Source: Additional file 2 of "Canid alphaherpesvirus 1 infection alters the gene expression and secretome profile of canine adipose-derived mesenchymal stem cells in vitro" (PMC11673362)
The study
The authors ask whether canid alphaherpesvirus 1 (CHV), a DNA virus of dogs, can infect canine adipose-derived mesenchymal stem cells in culture, and what infection does to their gene expression and secreted proteins. They use a wild-type CHV strain (29107) recovered from the organs of a 6-day-old golden retriever. The Madin-Darby Canine Kidney (MDCK) line, known to be susceptible to CHV, is used to grow the virus and as the control line.

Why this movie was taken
It follows a confluent MDCK monolayer inoculated with CHV, as the reference for a matching movie of stem cells. It is a single-panel, greyscale, label-free transmitted-light time-lapse from a Lux2 live imaging platform; there is no fluorescent marker, so only cell shape and arrangement can be seen. No uninfected control is shown in this file. The printed clock (days, hours, minutes, seconds) runs from 0 to 4 d 21 h 15 min 4 s. Whether zero is inoculation or the start of imaging, and the exact dose for this recording, are not stated. Scale bar 200 µm.

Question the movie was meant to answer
Does the MDCK monolayer change in appearance after CHV inoculation, and if so, how, when and where in the field?

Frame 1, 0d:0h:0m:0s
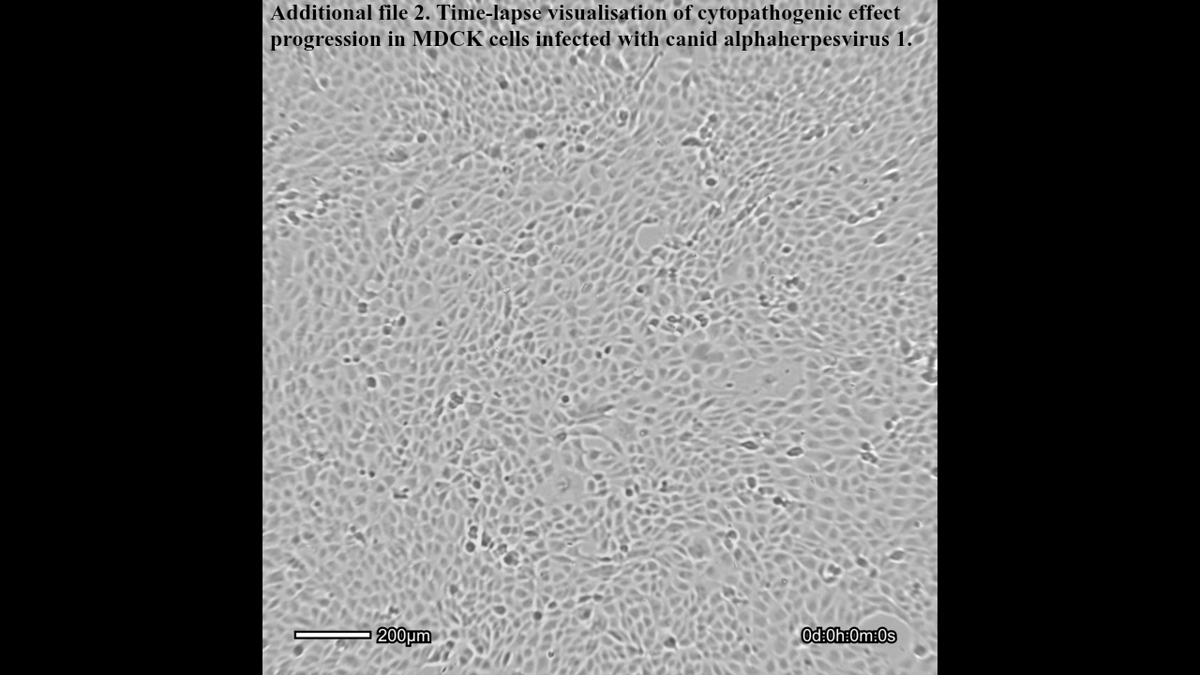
MDCK cells are a canine kidney epithelium that grows as a single sheet, each cell held to its neighbours by adherens and tight junctions and to the dish by integrin adhesions. That continuity makes a barrier, but it also suits an alphaherpesvirus. In related viruses, envelope glycoproteins bind surface receptors, the genome replicates in the nucleus, and progeny pass both through the medium and directly across cell contacts. Infected cells typically lose their cytoskeletal tension and adhesion, round up and detach, so foci of damage can widen into plaques. The experiment asks whether, when and where CHV breaks this sheet.

For now the epithelium is essentially intact: small polygonal cells pack edge to edge in a cobblestone, grading into more elongated, aligned cells in places. A few broad, smooth patches interrupt it. At least one has a nucleus-like structure at its centre, so it is probably a very large, flattened cell; others may be small gaps. Scattered compact, rounded cells, single or clustered, could be dividing, dying or loosely attached, as in any crowded culture. They form no expanding focus yet, so they cannot be attributed to virus, and this label-free view would not reveal cells already infected but still normal in shape.

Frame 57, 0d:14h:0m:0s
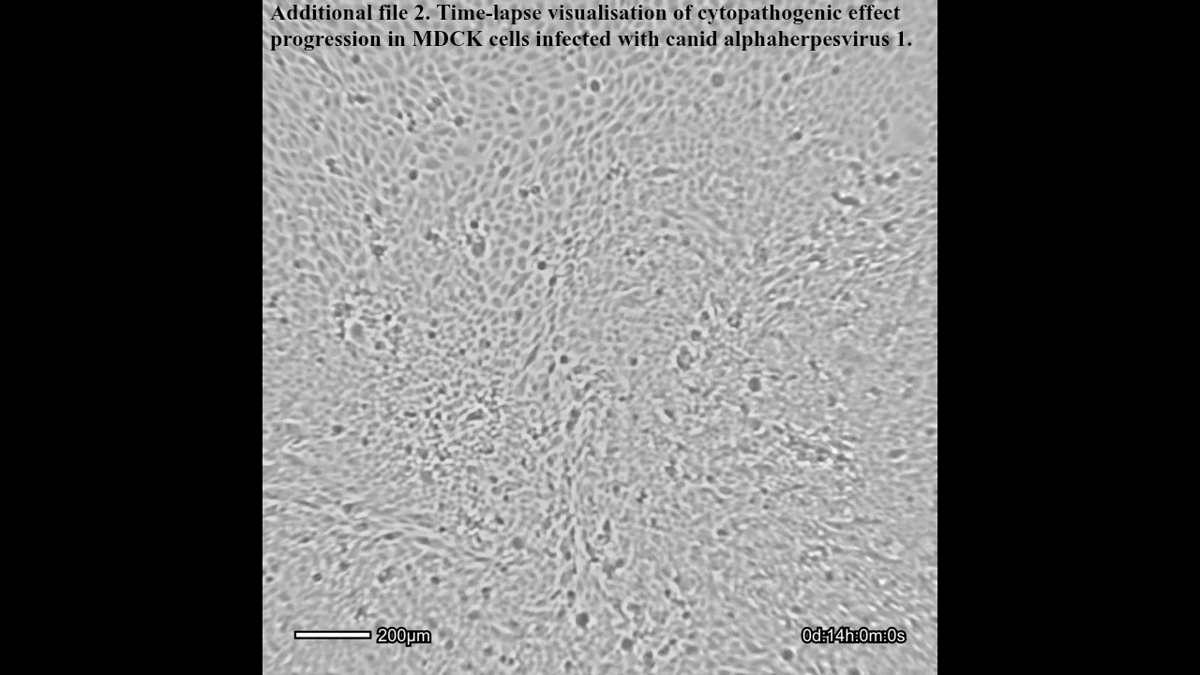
The epithelium is still closing ranks rather than breaking down: over 14 hours it stays continuous, and no cleared area or widening ring of rounded cells appears. Instead the sheet flows and converges. The cobblestone on one flank streams toward the lower half while the opposite flank sweeps inward, each at roughly 30-60 µm an hour, and a band of elongated, aligned cells forms and shifts where they meet. That is collective migration, with neighbours pulling on one another through their junctions.

Cells crowd most strongly on the side where distinct polygons have given way to a fine, tightly packed mosaic, while larger cobblestone cells persist toward the opposite upper edge. Focus is softer there, so some of that grain may be optical. The broad smooth patches largely disappear from view. Inflow compresses the tissue, and division probably adds cells.

Compact, dark cells gather beside the band, but they also fit crowding, mitosis or extrusion. In related alphaherpesviruses a first replication cycle takes much of a day, so infection could already be under way without visible damage; these frames cannot show it.

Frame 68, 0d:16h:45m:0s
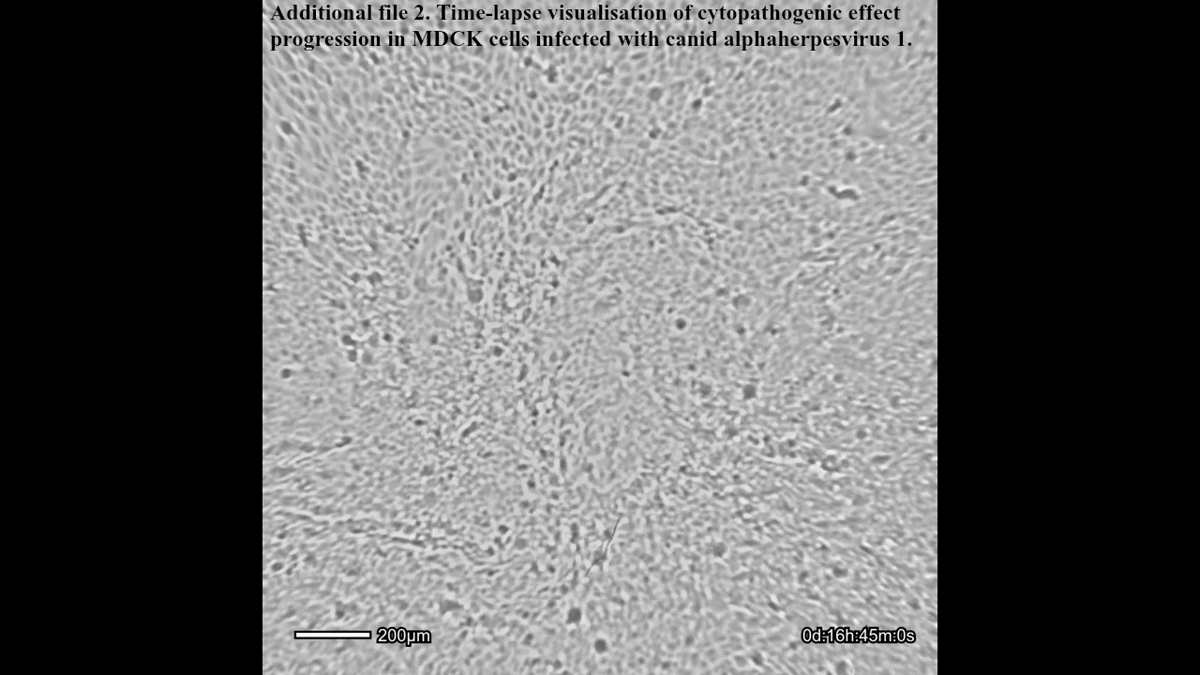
The epithelium is still moving and packing as a connected sheet, with no sign of plaque formation. The remaining cobblestone cells flow toward the denser tissue beside them. One large dark body, a cell or clump riding in the sheet, travels roughly 120 µm that way in under three hours, and cells nearer the upper edge on the other flank sweep inward at 50-60 µm an hour, while the lower edge barely moves. Movement in different directions at different speeds means converging tissue flow rather than stage drift. Behind and around the dark body, broad polygons give way to small, tightly packed profiles, as expected if cells arrive faster than they leave; division could add to this.

The compact cells I noted beside the elongated band do not expand outward as a focus. Their original patch becomes less distinct, while similar cells appear farther up in the former cobblestone. That shift fits a moving zone of compression better than viral spread, though early rounding of infected cells cannot be excluded. A neighbouring cluster of rounded cells persists and rearranges without opening a gap, so adhesion still appears to hold.

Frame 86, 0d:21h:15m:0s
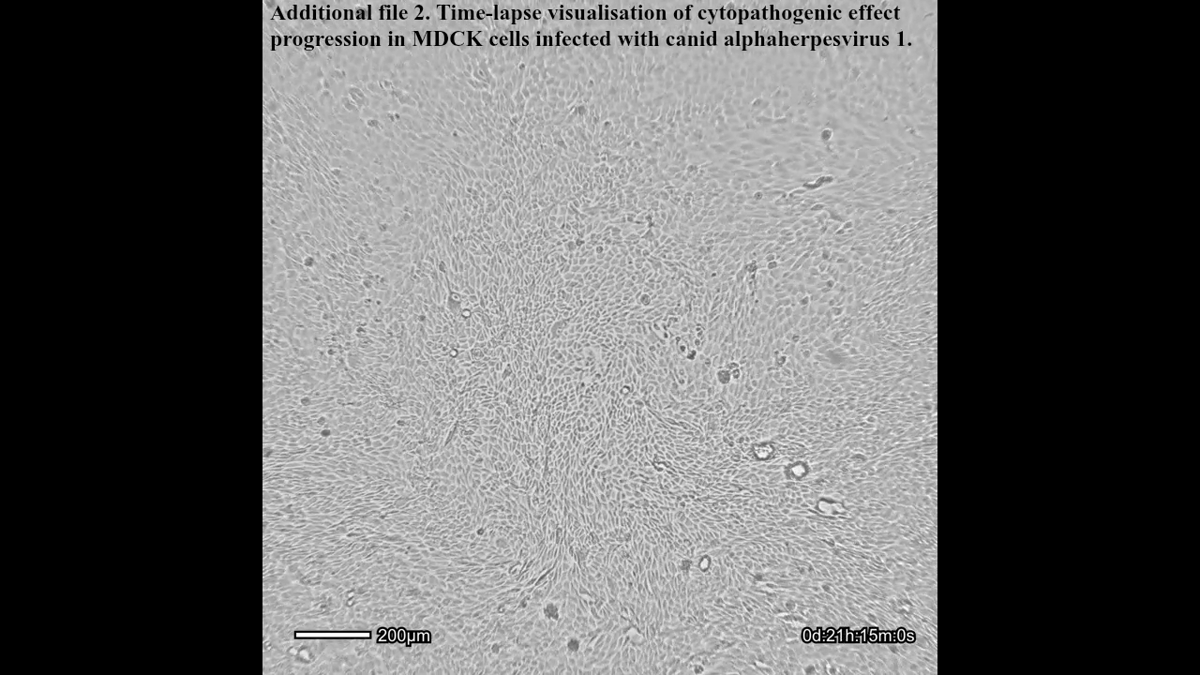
The epithelium is beginning to lose continuity at a few separate points. From 19 h, when focus becomes sharp enough to show them, small bright openings with thick, dark rims are present and widen. Three lie along one line of elongated cells, and smaller ones appear elsewhere by 21 h 15 min. The largest reach roughly 40-70 µm, only a few cell widths. At least two open where compact, dark cells sat beforehand, suggesting that those cells rounded, died or let go and that neighbours under tension pulled the gap wider. Small groups of dark, rounded cells also gather nearby, while most of the sheet stays tightly joined.

Scattered openings, each growing from a point, fit early CHV plaques, and the timing would suit a first replication cycle. Crowding-driven extrusion, tension tears or fluid blisters, which confluent MDCK sheets form by pumping fluid beneath themselves (PMC10690596), remain possible without an uninfected control.

The sharper focus also confirms the crowding: orderly polygonal and spindle-shaped cells in the middle are packed at roughly 3,000 per mm², against about 900-1,000 at the start. Blur coarsened the earlier grain, but the compression was real.

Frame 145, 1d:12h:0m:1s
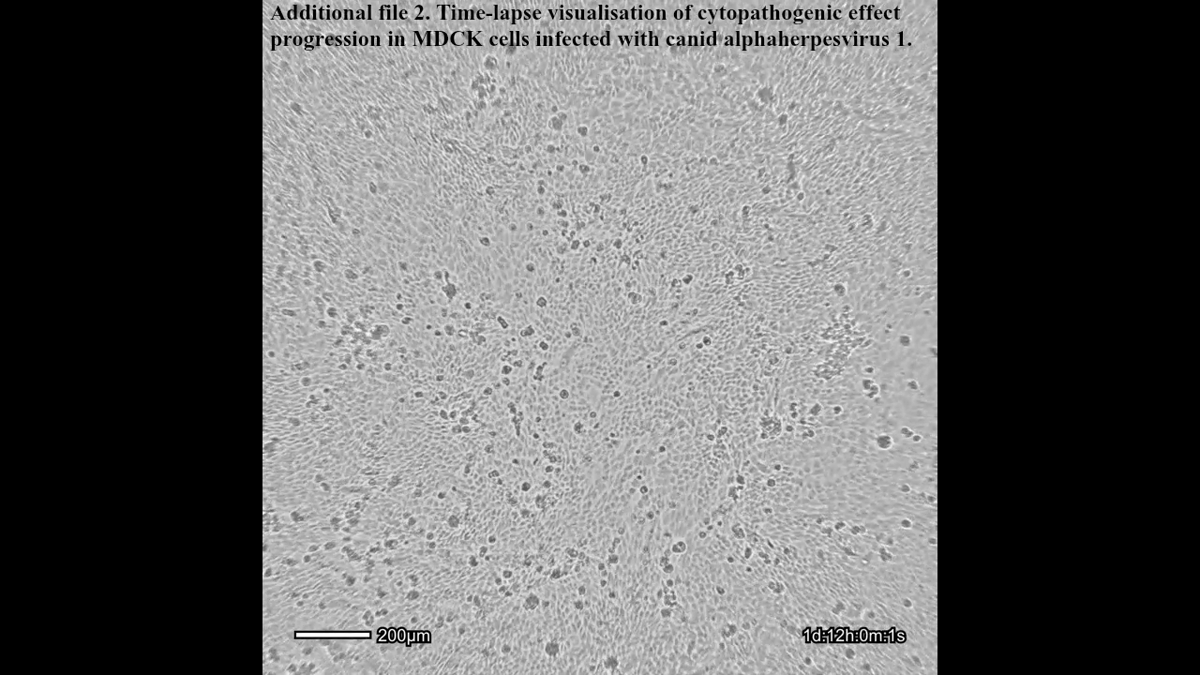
The early openings have closed, but the epithelium is now shedding or rounding many single cells. The elongated opening goes by about 21 h 45 min, the others shrink from then on, and by 23 h 45 min all the thick-rimmed holes are gone, leaving crumpled, dark cells near where the main row had been. A CHV plaque should widen rather than vanish within 2.5 hours, so my plaque reading was probably wrong; collapsing fluid blisters or small tears pulled shut by neighbours fit better.

Compact, dark cells then accumulate across much of the field, most clearly up to about 1 d 7 h and more slowly afterwards. They sit singly, in short chains and in a few loose clusters, one reaching nearly 200 µm, while polygonal and spindle-shaped cells remain joined between them. Infected cells losing tension and adhesion could round up like this at many sites, with neighbours closing the spaces they leave. Extrusion from a crowded sheet could look the same, so scattered cytopathic effect is plausible, but no cleared plaque has formed.

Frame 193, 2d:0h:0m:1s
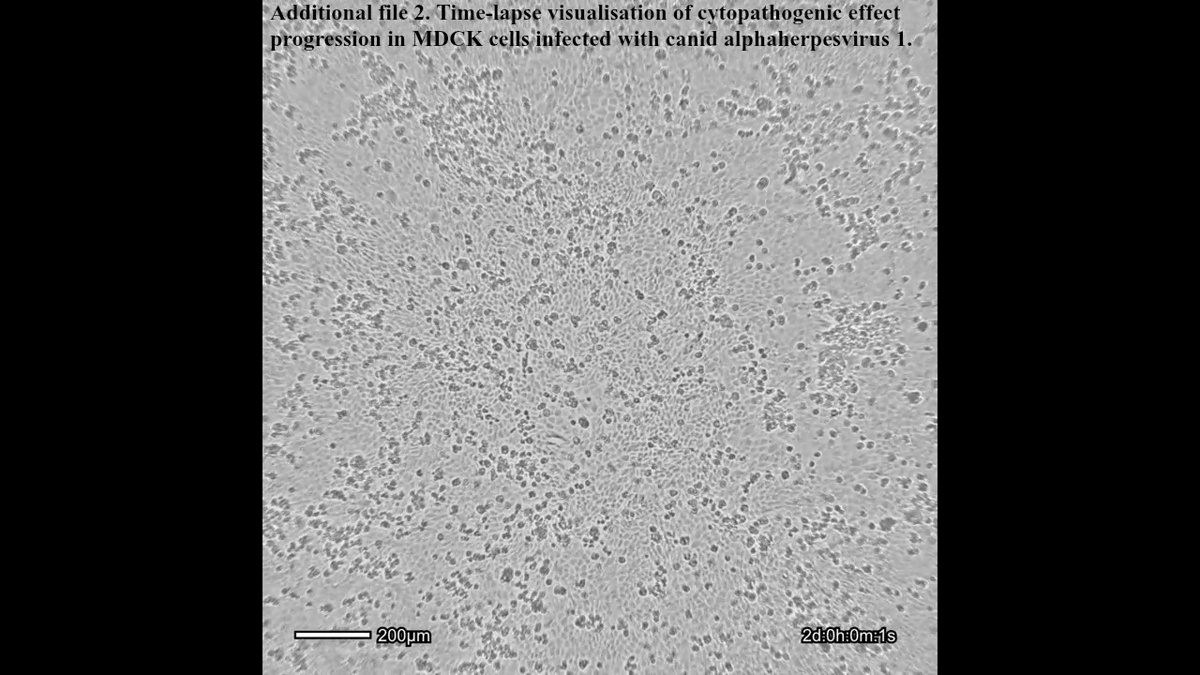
Rounding now spreads through the epithelium. Rounded cells increase gradually until about 1 d 16 h, then faster, and by 2 d they lie across nearly the whole field, roughly two to three times more numerous than 12 hours earlier. Old groups also enlarge: the loose cluster near one side grows from nearly 200 to roughly 300 µm long, and a few cells near the upper edge become a broad band. Rounding is densest along the lower flank; the upper corner opposite that band fills mainly in the last two hours.

Many scattered starts, growing clusters and acceleration fit viral amplification, with progeny from earlier infected cells reaching neighbours and cells farther away. This strengthens the case for cytopathic effect over simple crowding, though neither virus nor cell death is visible directly. Rounded cells mostly stay in clumps, so many probably keep some adhesion. Polygonal cells still pave much of the centre, while smooth, weakly textured areas between clumps may be flattened cells or exposed dish; no clean-edged plaque is evident.

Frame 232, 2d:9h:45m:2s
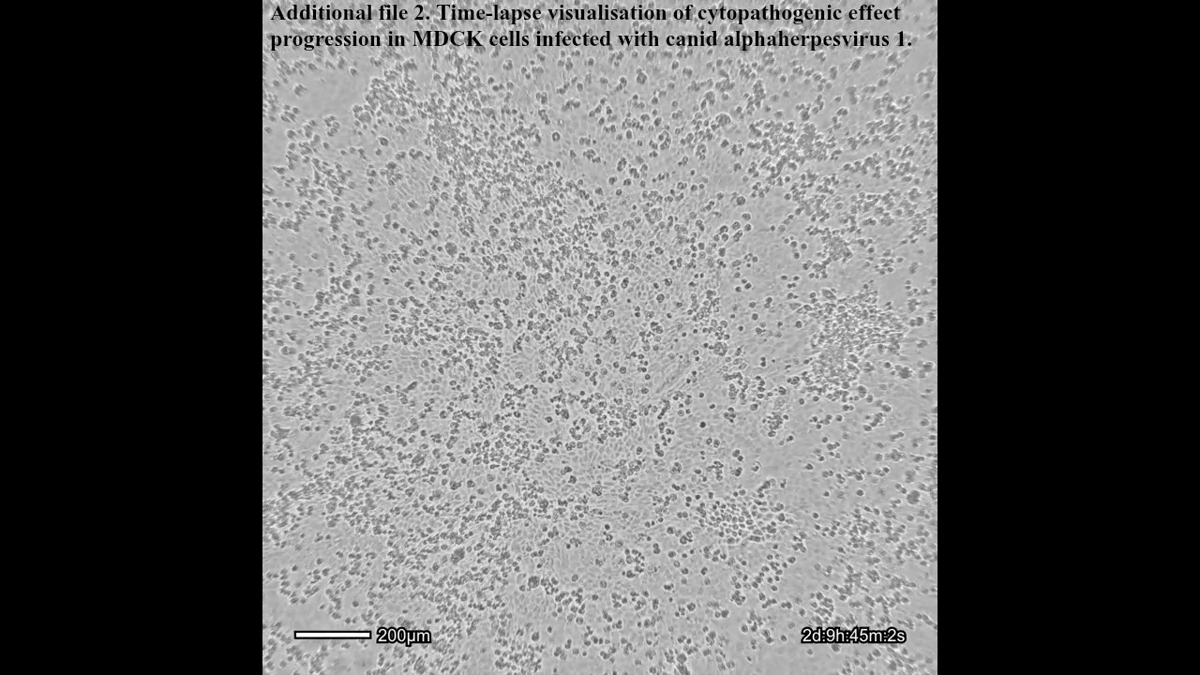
Rounding reaches deeper into the part of the epithelium that had held out, then nearly levels off. The centre, still largely paved with polygonal cells at 2 d, fills with rounded ones mostly before about 2 d 5 h, and the lower flank beside it becomes markedly denser. After that the number of rounded cells barely changes, although polygonal cells remain between them. The first wave therefore seems to have used up the cells ready to round; the rest may be uninfected, infected later, or slower to respond.

Rounded cells also gather. Loose chains near one upper edge draw into a compact mass, and a new cluster roughly 200 µm across builds in the lower part of the sheet after about 2 d 3 h. The older large cluster grows denser but hardly longer. Local cell-to-cell spread could create such foci, but contraction of the sheet sweeping loosened cells together would look similar.

Polygonal and spindle-shaped cells still show between the rounded ones, so the sheet is failing cell by cell. Most rounded cells remain in the field, suggesting that weakened adhesion precedes release; no cleared plaque has opened.

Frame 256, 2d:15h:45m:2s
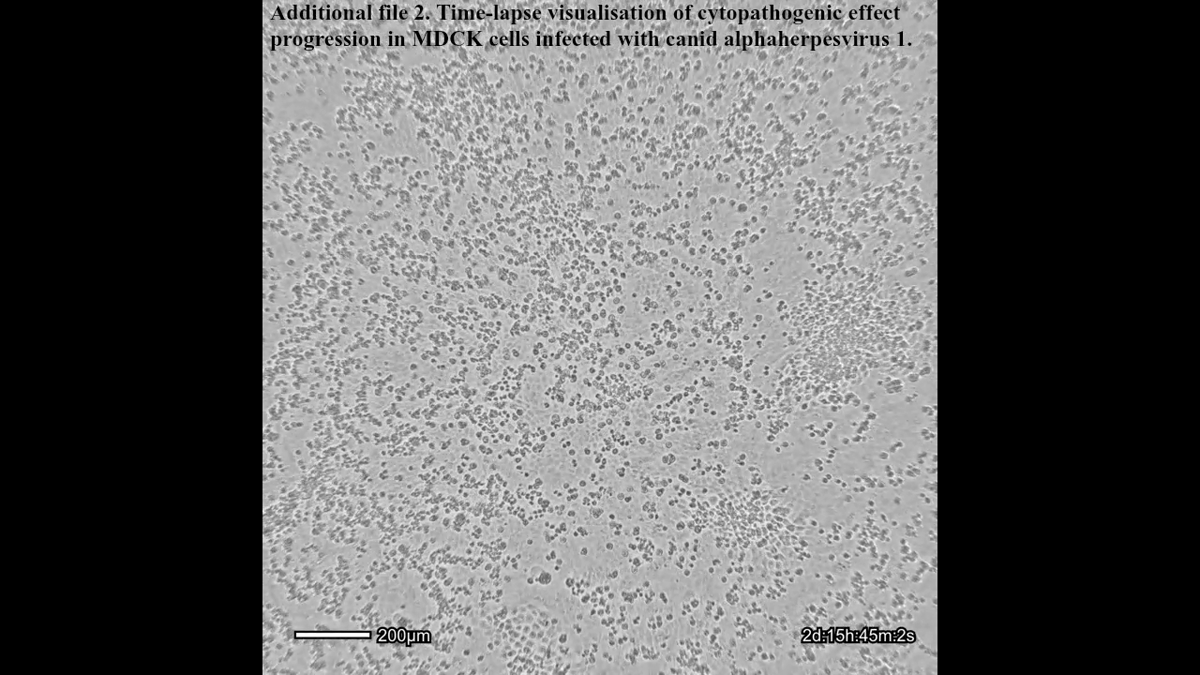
The epithelium is now thinning between cells that have already rounded, more than recruiting a large new wave. Across the centre, the fine mesh of small packed polygons fades over these six hours and gives way to smoother ground, some of it still crossed by faint outlines of broad cells. Surviving neighbours may be spreading flat to cover the space left as others round up, as an epithelium does when it loses cells; some smooth areas could instead be bare dish, which this contrast cannot settle.

Rounded cells also keep consolidating. The older large cluster broadens from roughly 260 to 330 µm, the lower one from about 220 to 320 µm, and a small new group appears near the lower edge. Elongated cells fringe the first two, while the ground between them loses many of its scattered rounded cells. That pairing favours retraction and gathering of loosened cells, though local viral spread could also enlarge the clusters. Most rounded cells still remain in the field, so wholesale release has not begun.

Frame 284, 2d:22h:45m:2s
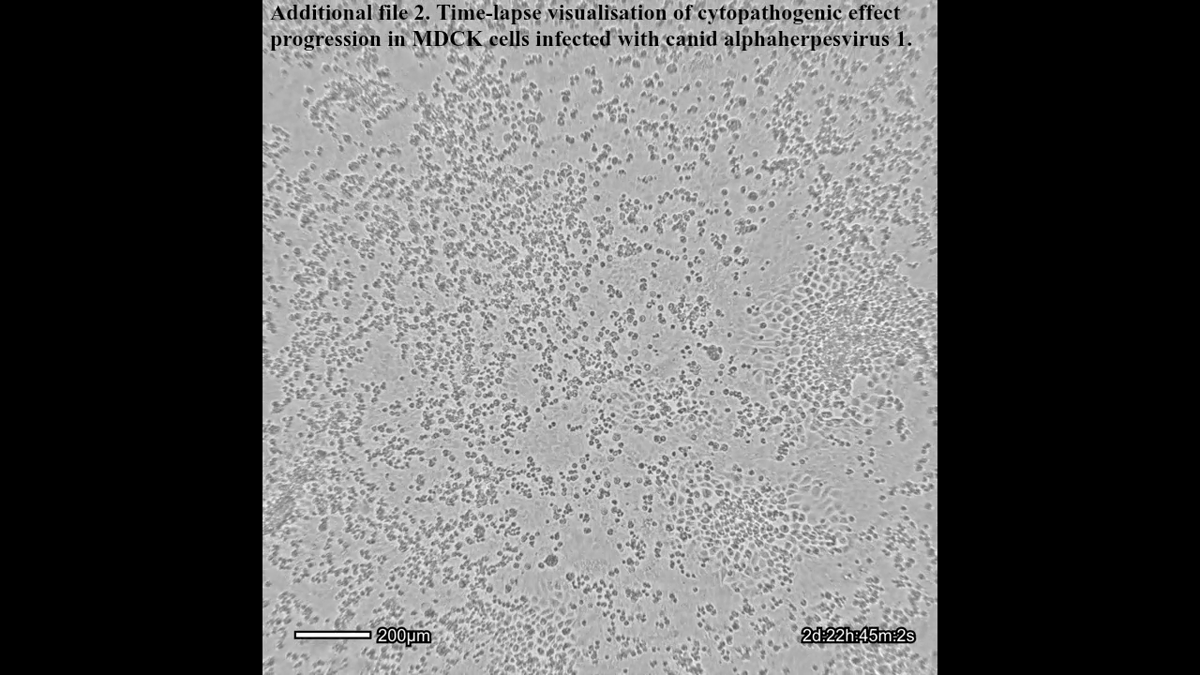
The epithelium is now coming apart in spreading foci, where attached cells round up and separate from their neighbours. The large side cluster widens to roughly 450 µm and reaches the field edge, the lower one grows to a similar width including its fringe, and the small group near the lower edge more than doubles. The change is gradual and clearest after about 2 d 19 h.

At their margins, plump polygonal cells with bright, distinct borders appear in ground that looked smooth before, while elongated cells fan out from the large cluster as if under tension. That ground was therefore covered by flat cells, not bare dish, at least there. Recruitment in place now explains the growth better than the sweeping of loosened cells I favoured earlier; cell-to-cell viral spread is a likely cause, though contraction may help.

Elsewhere, older rounded cells draw into chains and clumps around widening smooth patches. Most remain in view, so mass detachment still has not occurred.

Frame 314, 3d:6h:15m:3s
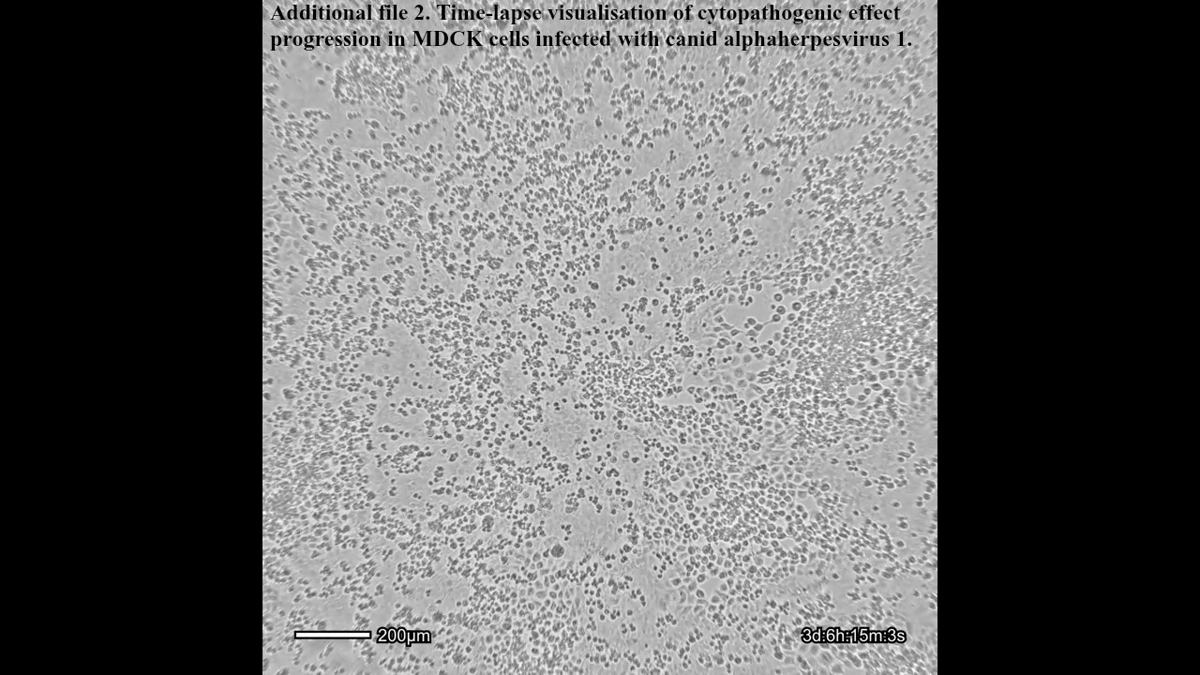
The epithelium's foci of rounding are now joining up. Plump, bright-edged polygonal cells fill the ground between the large side cluster and the lower one until the two form a nearly continuous zone, most clearly after about 3 d 2 h. The cluster near the lower edge spreads upward in the same way, and a compact group gathers in the centre. Because the new cells appear beside existing foci, contact spread of CHV remains the likely driver, with cells losing spread area before they round fully, though contraction of the sheet could also crowd and thicken them.

Tension may now exceed adhesion in places. By 3 d 6 h a smooth, sharply bordered opening roughly 130 µm wide lies at the inner margin of the side cluster, where elongated cells had stretched. It is probably a retraction gap, but it could reseal as the early ones did.

Older rounded cells elsewhere shift together and thin modestly as smooth patches widen; most remain in view, so many are probably still tethered.

